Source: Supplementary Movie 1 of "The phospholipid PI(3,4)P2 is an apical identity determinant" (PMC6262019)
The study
The authors use MDCK-II dog kidney epithelial cells embedded in extracellular matrix (Matrigel), where single cells grow into three-dimensional cysts, to ask how phosphoinositide lipids and the enzymes that modify them relate to apical-basal polarity and lumen formation.

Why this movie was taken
It is part of the basic description of where one lipid, PI(3,4)P2, is found as a cyst develops. No inhibitor or knockdown is mentioned. Cells stably express TagRFPT-Rab11a (a GTPase used as a recycling endosome marker) and GFP-2xPH-TAPP1 (a PI(3,4)P2-binding probe). Three panels: left, Rab11a, inverted greyscale (darker = more signal); middle, PI(3,4)P2 probe, inverted greyscale; right, merge, Rab11a red and probe green, overlap yellow to orange. Spinning-disk confocal; one plane was chosen by hand at each time point, so focus may shift. Stated timing: every 60 min, 16 to 52 h after plating; the file has more distinct frames than this implies, so the interval is unsure. No clock or scale bar is visible in the frames supplied.

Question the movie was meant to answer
Where are Rab11a and the PI(3,4)P2 probe as a cyst develops, and how do their distributions compare over time?

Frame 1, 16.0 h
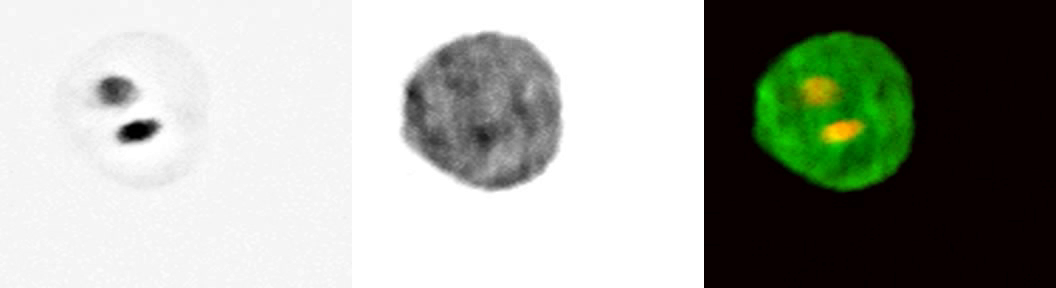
MDCK-II kidney cells in Matrigel build a hollow cyst from one founder cell: daughters stay attached, point their basal surfaces at the matrix, and create an apical surface between themselves that opens into a lumen. In other MDCK work, apical proteins first lie on the outer surface, are internalised into Rab11a recycling endosomes, which gather around the interphase centrosome, and then travel to the cell-cell contact, where the apical membrane initiation site forms (PMC13553070). Phosphoinositides help give each membrane its identity. The movie asks whether PI(3,4)P2, reported by the tandem TAPP1 PH domains, accompanies Rab11a endosomes, the cell surface or the nascent apical membrane.

At 16 h the structure is a compact, rounded body with no recognisable lumen. Rab11a endosomes are gathered in two compact interior clusters, one rounded and one denser and elongated, with almost none at the matrix-facing edge. Two clusters would fit a two-cell stage, one per cell, but no dividing membrane is clear, so cell number remains uncertain. The PI(3,4)P2 probe is spread throughout, probably including a large unbound cytosolic pool; much of its patchy texture is uneven illumination, so it does not show lipid at the periphery. The probe is about 1.3 times its surroundings at the elongated Rab11a cluster but not raised at the rounded one, suggesting some PI(3,4)P2 on or near one set of endosomes. Apical polarity is not yet evident.

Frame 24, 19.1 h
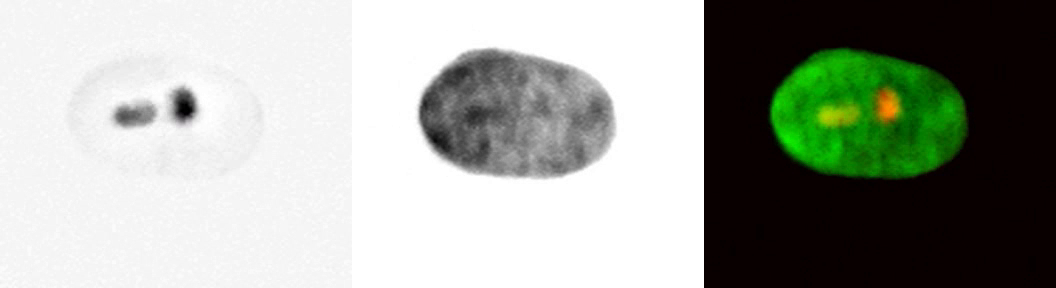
The structure now looks more like a two-cell doublet, with each cell's Rab11a endosomes gathered toward the future contact. The round body has become an oval, and the two Rab11a clusters lie along its long axis, one on each side of the middle. The PI(3,4)P2 probe steps from stronger in one half to weaker in the other roughly between them, as expected if sister cells hold different probe levels, though no membrane is resolved. This strengthens the earlier two-cell reading.

The shape change appears in a single step, so elongation cannot be separated from the doublet rotating or a different plane being chosen.

PI(3,4)P2 probe is again enriched, by about a quarter over its surroundings, at the Rab11a cluster in the probe-rich half, but is hardly raised at the denser Rab11a cluster opposite, so the two signals do not scale together. The rest of the probe is cytoplasmic, with no convincing enrichment at the matrix-facing edge. Neither marker forms a line along the presumed contact, and no lumen has opened, so Rab11a endosomes may be converging there before an apical membrane is recognisable.

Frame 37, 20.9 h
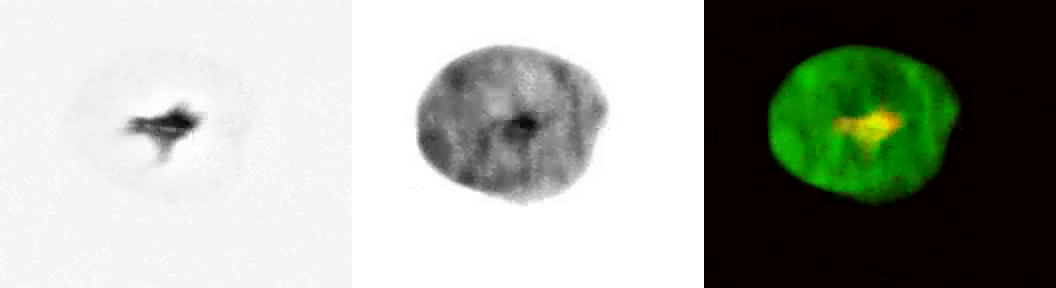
The cells are now focusing their Rab11a endosomes on one shared interior site, probably where an apical membrane initiation site is being assembled. The two separate Rab11a clusters first abut as a two-lobed body, then form a single branched cluster near the centre. In other MDCK doublets, the recycling compartments of both cells also move toward the bridge between them before apical cargo accumulates there (PMC4822036). Delivery toward a common contact would explain what is seen here, though rotation or the hand-chosen plane could contribute to these stepwise changes.

PI(3,4)P2 probe now peaks at this site, rising from about 1.2 to 1.4 times its surroundings as the cluster branches, and overlaps Rab11a more strongly than before. The lipid is probably enriched on the converging endosomes, on nascent apical membrane, or both; this resolution cannot separate them. The remaining probe is mainly cytoplasmic.

A notch in the outline marked a likely cell-cell boundary, and the outline has since rounded; the streaks of probe elsewhere follow the illumination pattern and do not add evidence for a contact. The branched Rab11a shape could reflect three or more cells meeting, but compression blocks blur its details and cell number is unresolved. No open lumen is visible.

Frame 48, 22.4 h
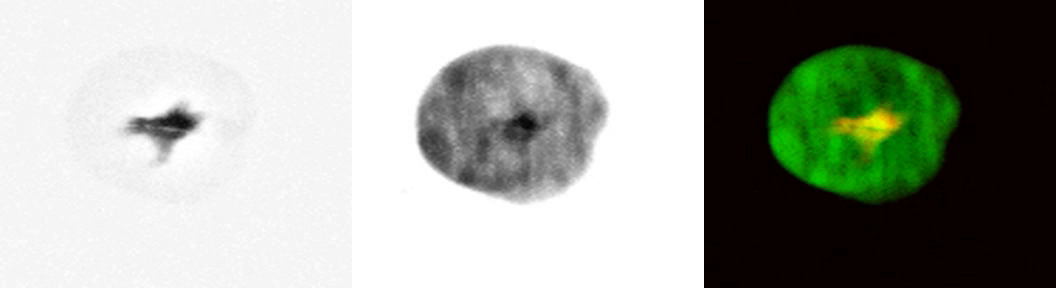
The cells show no real change over this interval: outline, Rab11a cluster and PI(3,4)P2 probe pattern stay the same. Because even the fine texture repeats, this is one recorded time point held, so it cannot show that the arrangement is stable in the living cells.

The cleaner image does sharpen the reading of the Rab11a site. Its branched shape persists, so the arms are not merely compression blocks, and three or more cells converging there remains possible. A thin Rab11a-poor line runs lengthwise through the cluster. It could be a cell-cell contact or a still-closed apical cleft with endosomes crowded on both sides, but without a membrane or junction marker this is a guess. The PI(3,4)P2 probe is not excluded from this line, which argues against fluid-filled space there.

PI(3,4)P2 probe and Rab11a both peak in the thick central part of the cluster and fall together toward the arm tips, so at this site the lipid broadly follows the endosomes rather than marking only one part of them. No open lumen is evident.

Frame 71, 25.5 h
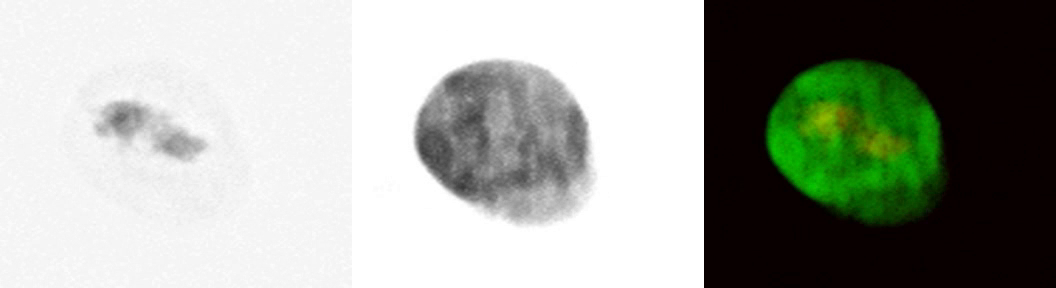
The cells' shared Rab11a site no longer appears as one focus, but this probably does not mean polarity has been lost. The branched cluster first became one compact, upright body, with PI(3,4)P2 probe concentrated in a short bar along one side and a fainter curved extension below. That bar fits lipid on a nascent apical membrane or contact flanked by endosomes, though no membrane is resolved.

The Rab11a endosomes then appear as two paler, looser clusters, and the PI(3,4)P2 probe loses its sharp central peak, keeping only weak overlap with both. A plane away from the apical site is a likely cause, because one end of the structure is now blurred. Rotation, or endosomes redistributing during a division, could also contribute, but no mitotic figure is recognisable. The later pattern simply repeats, probably one held time point.

The convergence noted earlier is therefore not shown to be lasting. Probe remains abundant in cytoplasm and near the periphery, and no open lumen is evident.

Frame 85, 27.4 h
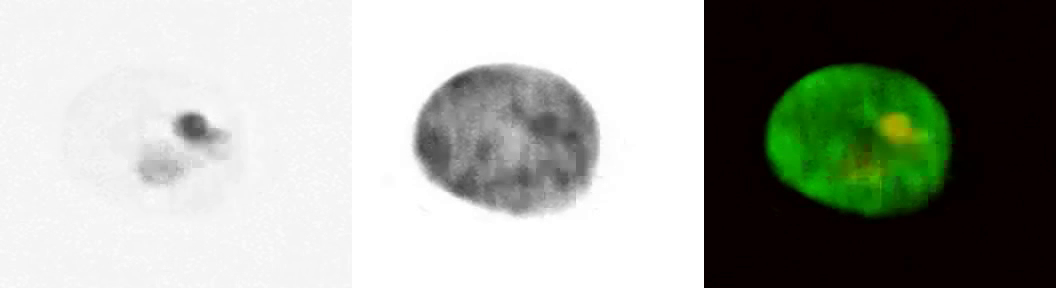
The cells again show a shared Rab11a site at their apparent contact, which supports the earlier view that its loss reflected plane or orientation rather than lost polarity. Rab11a endosomes fan from one side into a dense bar, with a faint signal on the opposite side. The PI(3,4)P2 probe is strongly raised along both bar and fan, to about 1.4 times its surroundings, and stops abruptly at the bar's straight far edge. Elsewhere the two halves differ little in probe, and one bright vertical stripe is uneven illumination, so the edge is mainly where the enriched site ends. A faint Rab11a line also continues from the bar. Together these are the best evidence so far for sister cells meeting there, with lipid on nascent apical membrane, closely packed endosomes, or both. The unchanged repeat is one held time point.

The structure then appears rounder, and Rab11a lies in a compact round focus with a short tail and a separate, paler cluster. PI(3,4)P2 probe is clearly enriched at the compact focus but not at the other. Endosome redistribution, rotation or a new plane could explain this single-step change. The dim centre between them cannot be identified as a lumen, because a nucleus or probe-poor cytoplasm would look similar.

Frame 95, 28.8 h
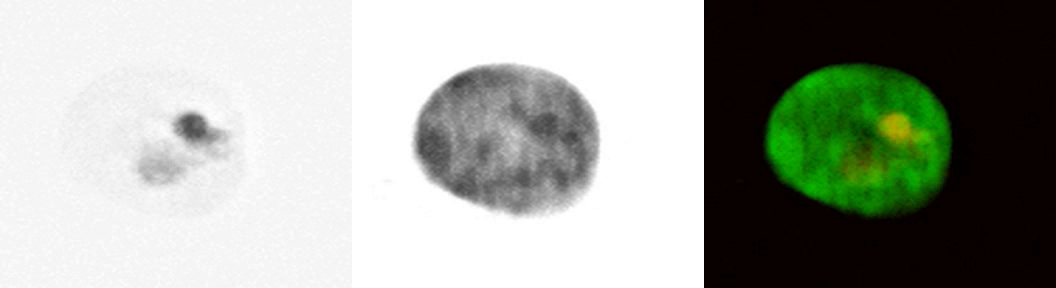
The cells show no real change over this interval: the outline, both Rab11a clusters and the PI(3,4)P2 probe pattern all repeat, so this is one recorded time point held, and it cannot tell us whether the endosomes are stationary in life.

The cleaner image does support the uneven pairing of the two markers. The compact Rab11a focus coincides with a distinct PI(3,4)P2 probe peak that continues along its tail, about a third above the surrounding cytoplasm overall. The paler, looser Rab11a cluster has no matching enrichment. Lipid may therefore mark only some Rab11a endosomes, or a membrane beside them, although part of the paler cluster may simply lie out of focus.

The other small probe patches, in the cytoplasm and near the periphery, fall where the field itself is brighter and so do not show lipid away from Rab11a. The probe-poor centre is real but diffuse, at roughly half the cytoplasmic level, with no apical border, so a nucleus remains as likely as a lumen and no lumen is evident.

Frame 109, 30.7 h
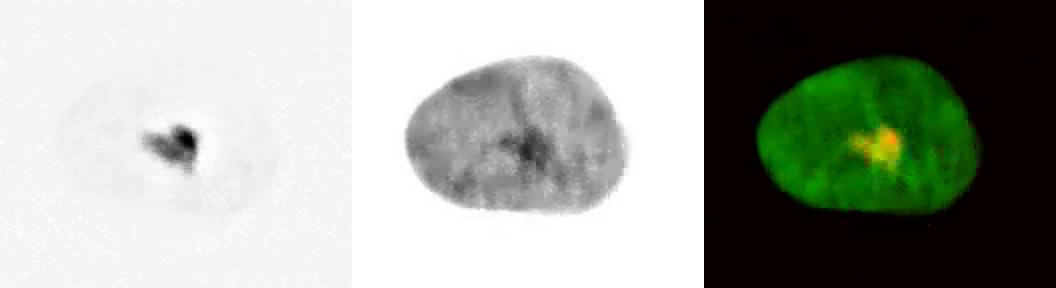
The cells have again gathered their Rab11a endosomes at one central site. The compact and paler Rab11a clusters give way to a lobed body with a tail, then to a dense focus with a short arm. PI(3,4)P2 probe peaks there as a bar, then as a branched patch overlapping most of the Rab11a, and reaches about 1.5 times its surroundings, the strongest pairing of the two so far.

Probe follows the Rab11a tail as well, so lipid and endosomes extend together toward the edge of the group. The straight probe bands running to the periphery coincide with stripes of uneven illumination and cannot be read as lateral contacts. A faint Rab11a rim briefly outlines one bulging cell and turns inward at a notch to meet the tail, which does support a cell boundary there. Cell number is still uncertain: this boundary needs only two cells, although a lobed meeting point would also fit three.

The single-step changes still allow for rotation or a new plane. The convergence, however, has recurred. No open lumen is resolved.

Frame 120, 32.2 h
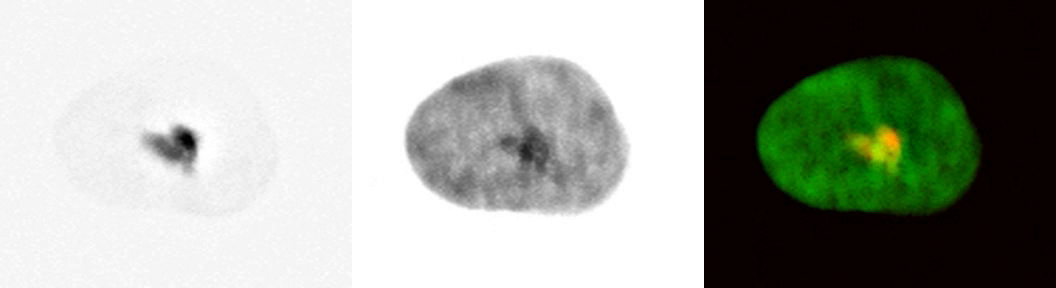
The cells show no real change over this interval. The outline, Rab11a cluster and PI(3,4)P2 probe pattern all repeat down to their texture, so this is one recorded time point held, and it says nothing about how long the convergence lasts.

The cleaner image confirms that PI(3,4)P2 probe is concentrated at the shared Rab11a site. The straight probe band from the periphery to the cluster also persists, but it lies on an illumination stripe, so it is not evidence of a lateral contact. Within the cluster, Rab11a is densest at the outer side of the main lobe, while PI(3,4)P2 probe is about as strong there as where the lobes join and along the short arm relatively more so. That modest offset would fit lipid on nascent apical membrane with endosomes crowded beside it, but lipid on only some of the endosomes would look similar. No open lumen is resolved.

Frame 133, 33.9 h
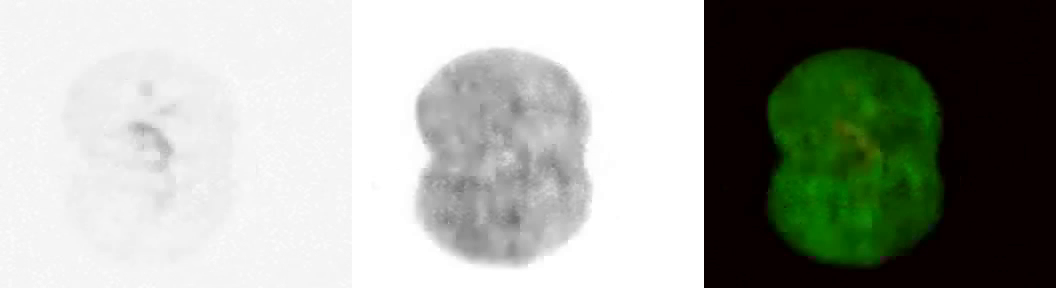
The cells disperse most of their clustered Rab11a during this interval. The Rab11a endosomes first spread into a dense lobe with a paler, looser part beside it. The PI(3,4)P2 probe peaks at the dense lobe, about a third above its surroundings, and is not raised over the paler part. A small probe-poor spot there lies where the field is generally dim, so it is weak evidence for any nascent lumen.

The cell group then becomes two-lobed, with opposed notches probably marking where cells meet. The peak Rab11a signal falls to less than half, the strongly labelled area shrinks about fivefold, and diffuse Rab11a in the cytoplasm rises slightly. What remains is a faint curved strip near the waist, plus small separate spots, and the probe's strong central peak disappears with it. In other MDCK cysts, apical cargo normally held around the centrosome with Rab11a endosomes is dispersed at metaphase (PMC13553070), so a cell entering or leaving division is a reasonable guess, but no mitotic figure is recognisable, and rearrangement or a new plane could also lower the signal. The strip could follow a curved apical surface. No lumen is shown.

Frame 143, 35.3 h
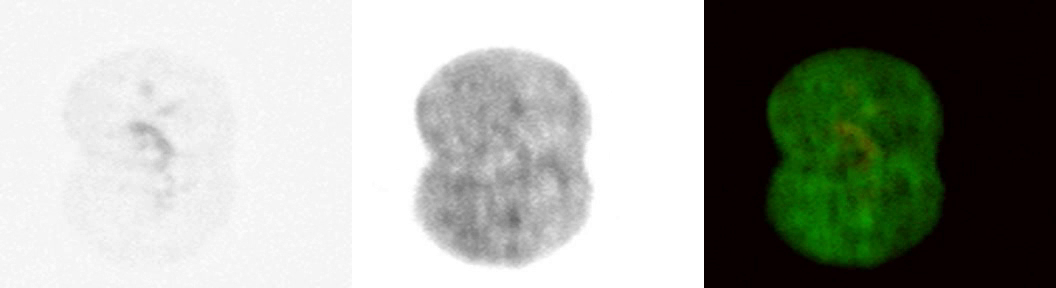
The cells show no real change over this interval. The two-lobed outline, the curved Rab11a strip and the PI(3,4)P2 probe pattern all stay in place while only the texture sharpens, so this is one recorded time point held.

The sharper image shows a small probe-poor pocket beside the Rab11a strip, at about 0.7 of the typical cytoplasmic level and dimmer than that place usually is, so it is a real feature of the cells. Rab11a curves around one side of it, as endosomes crowding beside an early lumen might. However, probe-poor patches as deep as this, some probably nuclei, have been present throughout the development of the group, and no continuous apical border closes the pocket, so a nucleus, vacuole or probe-poor cytoplasm remains at least as likely.

The PI(3,4)P2 probe is modestly raised along the strip, most at one end. The short separate Rab11a streak and the rounder Rab11a spot nearby carry similar, slight probe enrichment, so they give no evidence of endosomes with and without the lipid. With Rab11a so weakly clustered here, the probe's enrichment is weak too.

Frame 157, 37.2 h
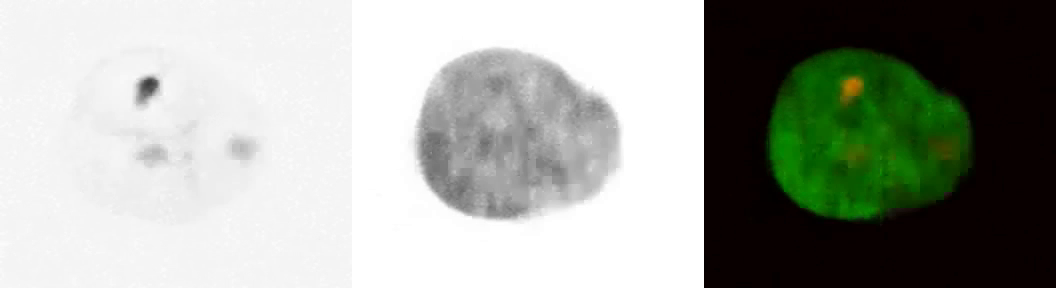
The cells briefly line their shared boundary with Rab11a while holding almost none in dense clusters, then show it gathered again in separate pools. Rab11a first forms two thin segments between a larger, probe-poor lobe and a smaller, probe-rich one, ending at the notch where the lobes meet. This is the clearest cell-cell contact so far. PI(3,4)P2 probe peaks on the thicker segment, although the rich lobe's cytoplasm adds to that overlap, and endosomes pressed against the contact would resemble Rab11a on the membrane. The larger lobe is rounded, with raised diffuse Rab11a, only two small spots and a paler central disc, as a cell in or near division might look, though no chromosomes are marked.

The group then rounds up with one bulge. Rab11a occupies a dense focus and two paler clusters, one in the bulge, while a faint Rab11a arc partly outlines the cell holding the dense focus. These may be separate cells' endosome pools, perhaps re-formed after a division, or brought into view by rotation or a new plane. The probe is only slightly raised at the dense focus, despite its strong Rab11a, and compression limits that comparison. The earlier probe-poor pocket is no longer recognisable, weakening the early-lumen reading.

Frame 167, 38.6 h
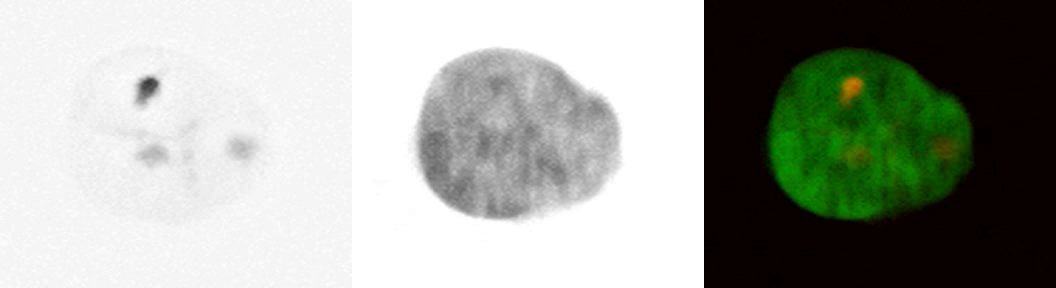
The cells show no real change over this interval: the outline, all three Rab11a clusters and the PI(3,4)P2 probe pattern repeat, so this is one recorded time point held.

The cleaner image does strengthen the idea that the Rab11a clusters belong to separate cells. A faint Rab11a line runs inward from the periphery between the dense focus and the nearest paler cluster, and short, broken segments near the centre lie between that cluster and the one in the bulge. These lines probably mark contacts among at least three cells, each with its own endosome pool, although strings of small endosomes could look similar. The probe is about a tenth higher along these lines than beside them, a hint of PI(3,4)P2 at the contacts. In this plane only the middle pool lies near the apparent meeting point, so the pools are not converged on a shared apical site.

The PI(3,4)P2 probe is raised by about a quarter at that middle pool, by about a fifth at the much denser focus, and little at the bulge cluster, so it again does not follow Rab11a abundance. No apical border or lumen is evident.

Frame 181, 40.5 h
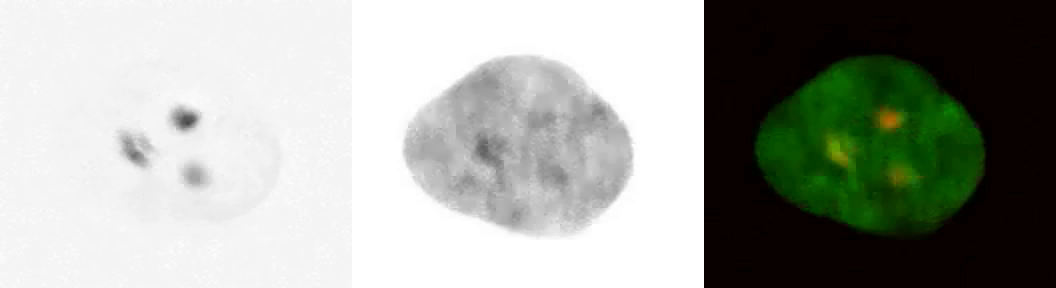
The cells still keep their Rab11a endosomes in separate pools, and all of these pools now carry PI(3,4)P2 to some degree. Four Rab11a clusters first appear, the densest inside a bulging cell faintly outlined by Rab11a, which supports the one-pool-per-cell reading. Three clusters then lie closer around the centre. The outlined cell persists, but a paler pool lies nearer its inner side; the dense pool may have moved inward, or a new plane or rotation may show a different one.

A cluster of paired Rab11a streaks with a thin gap persists through both arrangements, and PI(3,4)P2 probe is highest there each time, about 1.4 times its surroundings. This would fit endosomes or apical membranes facing each other across a closed cleft, although folded endosome clusters could look similar.

The probe is only about 1.15 to 1.3 times its surroundings at the other pools, including the densest ones, so every pool shows some enrichment but Rab11a abundance alone does not predict how much. Compression limits finer comparison at the end, and no open lumen is resolved.

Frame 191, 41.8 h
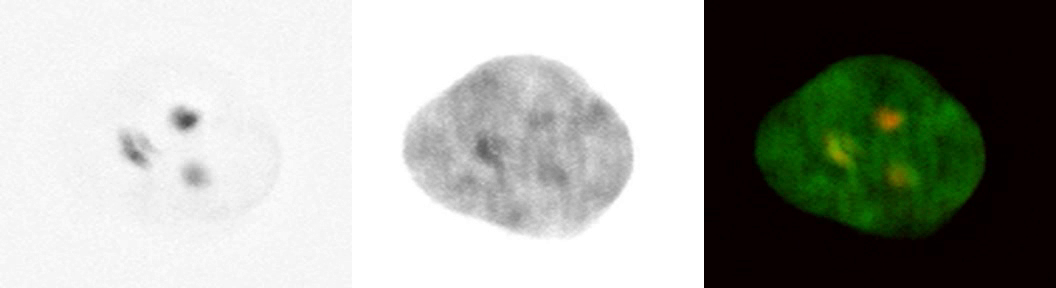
The cells show no real change over this interval: the outline, the three Rab11a pools and the PI(3,4)P2 probe pattern all stay in place while only the texture sharpens. This is one recorded time point held, so it cannot show that the pools are stationary in life.

The cleaner image confirms that the densest Rab11a pool carries a clear PI(3,4)P2 probe patch, as does the paler pool, each about a quarter above its surroundings. The strongest probe peak still lies at the paired Rab11a streaks, so all three pools carry some lipid, but not in proportion to Rab11a. At the dense and paler pools the probe lies within the Rab11a outline, as expected for lipid on or immediately beside these endosomes.

The faint Rab11a arc follows the bulging cell's matrix-facing edge, suggesting a little Rab11a near that surface. No apical border or lumen is evident.

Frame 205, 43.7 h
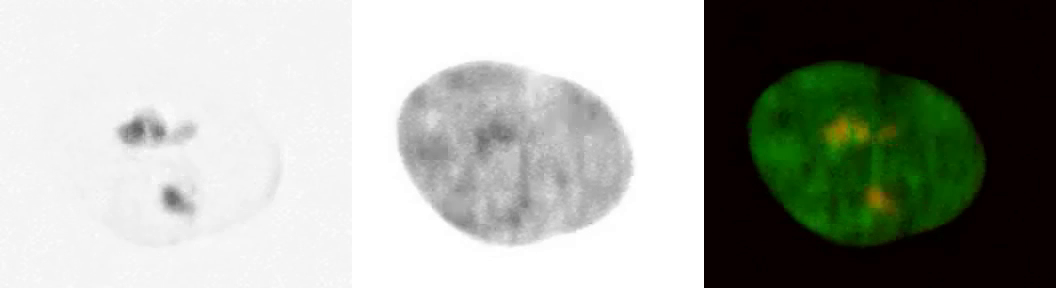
The cells have brought two of their Rab11a pools together at one interior site while a third stays apart, so convergence on a shared apical site is only partial. The paired Rab11a streaks come to lie beside a drawn-out pool, probably the former dense one. They then form a dense lobed cluster with a paler arm, while the separate pool becomes denser. Endosomes moving toward a common contact would fit, but the outline changes in the same steps, from angular to a smoother oval, so rotation or a new plane remains likely.

PI(3,4)P2 probe still peaks at the paired streaks and later at the lobed cluster, both nearly 1.5 times their surroundings, with about 1.3 times at the drawn-out pool and almost nothing at the paler arm that follows. The lipid thus favours one part of this site, perhaps nascent apical membrane or a subset of endosomes. The separate pool is also enriched, and the probe there rises slightly as its Rab11a increases, although compression blurs this comparison. Faint Rab11a still traces part of the matrix-facing edge. No open lumen is evident.

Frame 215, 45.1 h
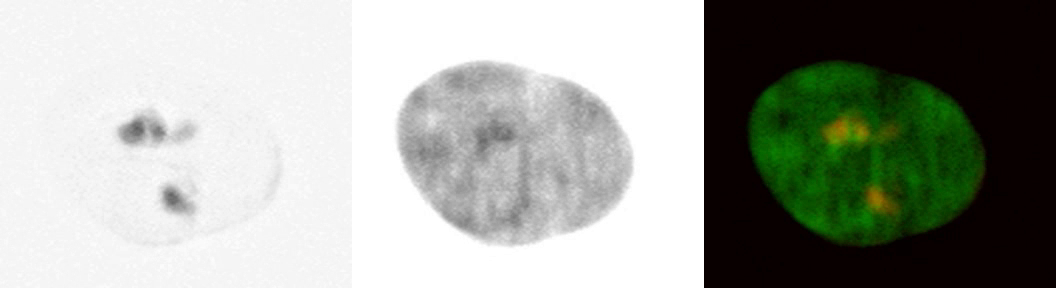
The cells show no real change over this interval: the outline, the lobed Rab11a cluster with its paler arm, the separate pool and the PI(3,4)P2 probe pattern all stay in place while only the texture sharpens. This is one recorded time point held, so it cannot show that the partial convergence is stable.

The cleaner image does resolve a narrow Rab11a-poor gap between the cluster's two lobes, where PI(3,4)P2 probe stays as high as in the denser lobe. Lipid on closely apposed apical membranes, with Rab11a endosomes on either side, would look like this, but so would probe between two endosome clumps that blur together. Because the gap contains probe, it is not evidence of an open lumen.

The separate pool carries a clear PI(3,4)P2 probe peak of its own, about a third above its surroundings, so the lipid is present at a pool that has not joined the shared site. The straight probe strip between the arm and this pool lies on an illumination stripe and does not show a lateral contact. The arm itself has almost no probe enrichment.

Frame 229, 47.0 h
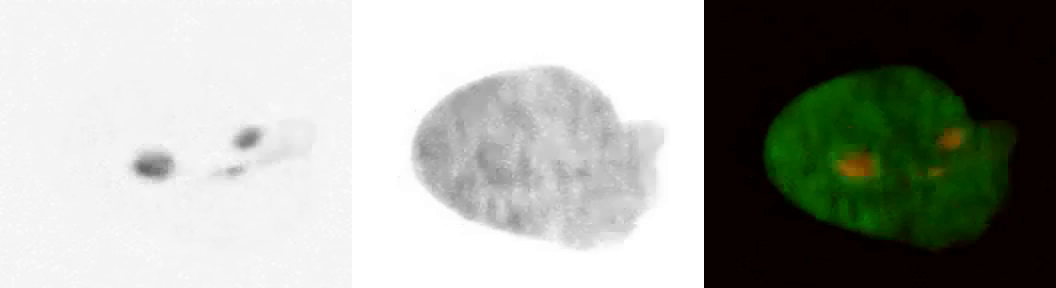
The cells are again holding their Rab11a endosomes in separate pools, so the partial convergence did not last in view. The lobed cluster and its arm give way to one dense, tailed cluster, while the other pool lies farther away, at the inner side of a bulging cell faintly outlined by Rab11a. That position suggests the cell's endosomes face its neighbours rather than the matrix, as expected before apical delivery.

PI(3,4)P2 probe peaks strongly at both pools, at about 1.6 and 1.4 times the surrounding cytoplasm, so well-separated pools can each carry the lipid.

Later, Rab11a forms a compact oval cluster, a smaller pool beside a newly visible protrusion with faint Rab11a, and a thin streak. The probe is raised by about a third at all three, less than in the previous arrangement, although compression blurs the probe detail and the protrusion's edge. Cell rearrangement, rotation or refocusing could explain these single-step changes. No open lumen is evident.

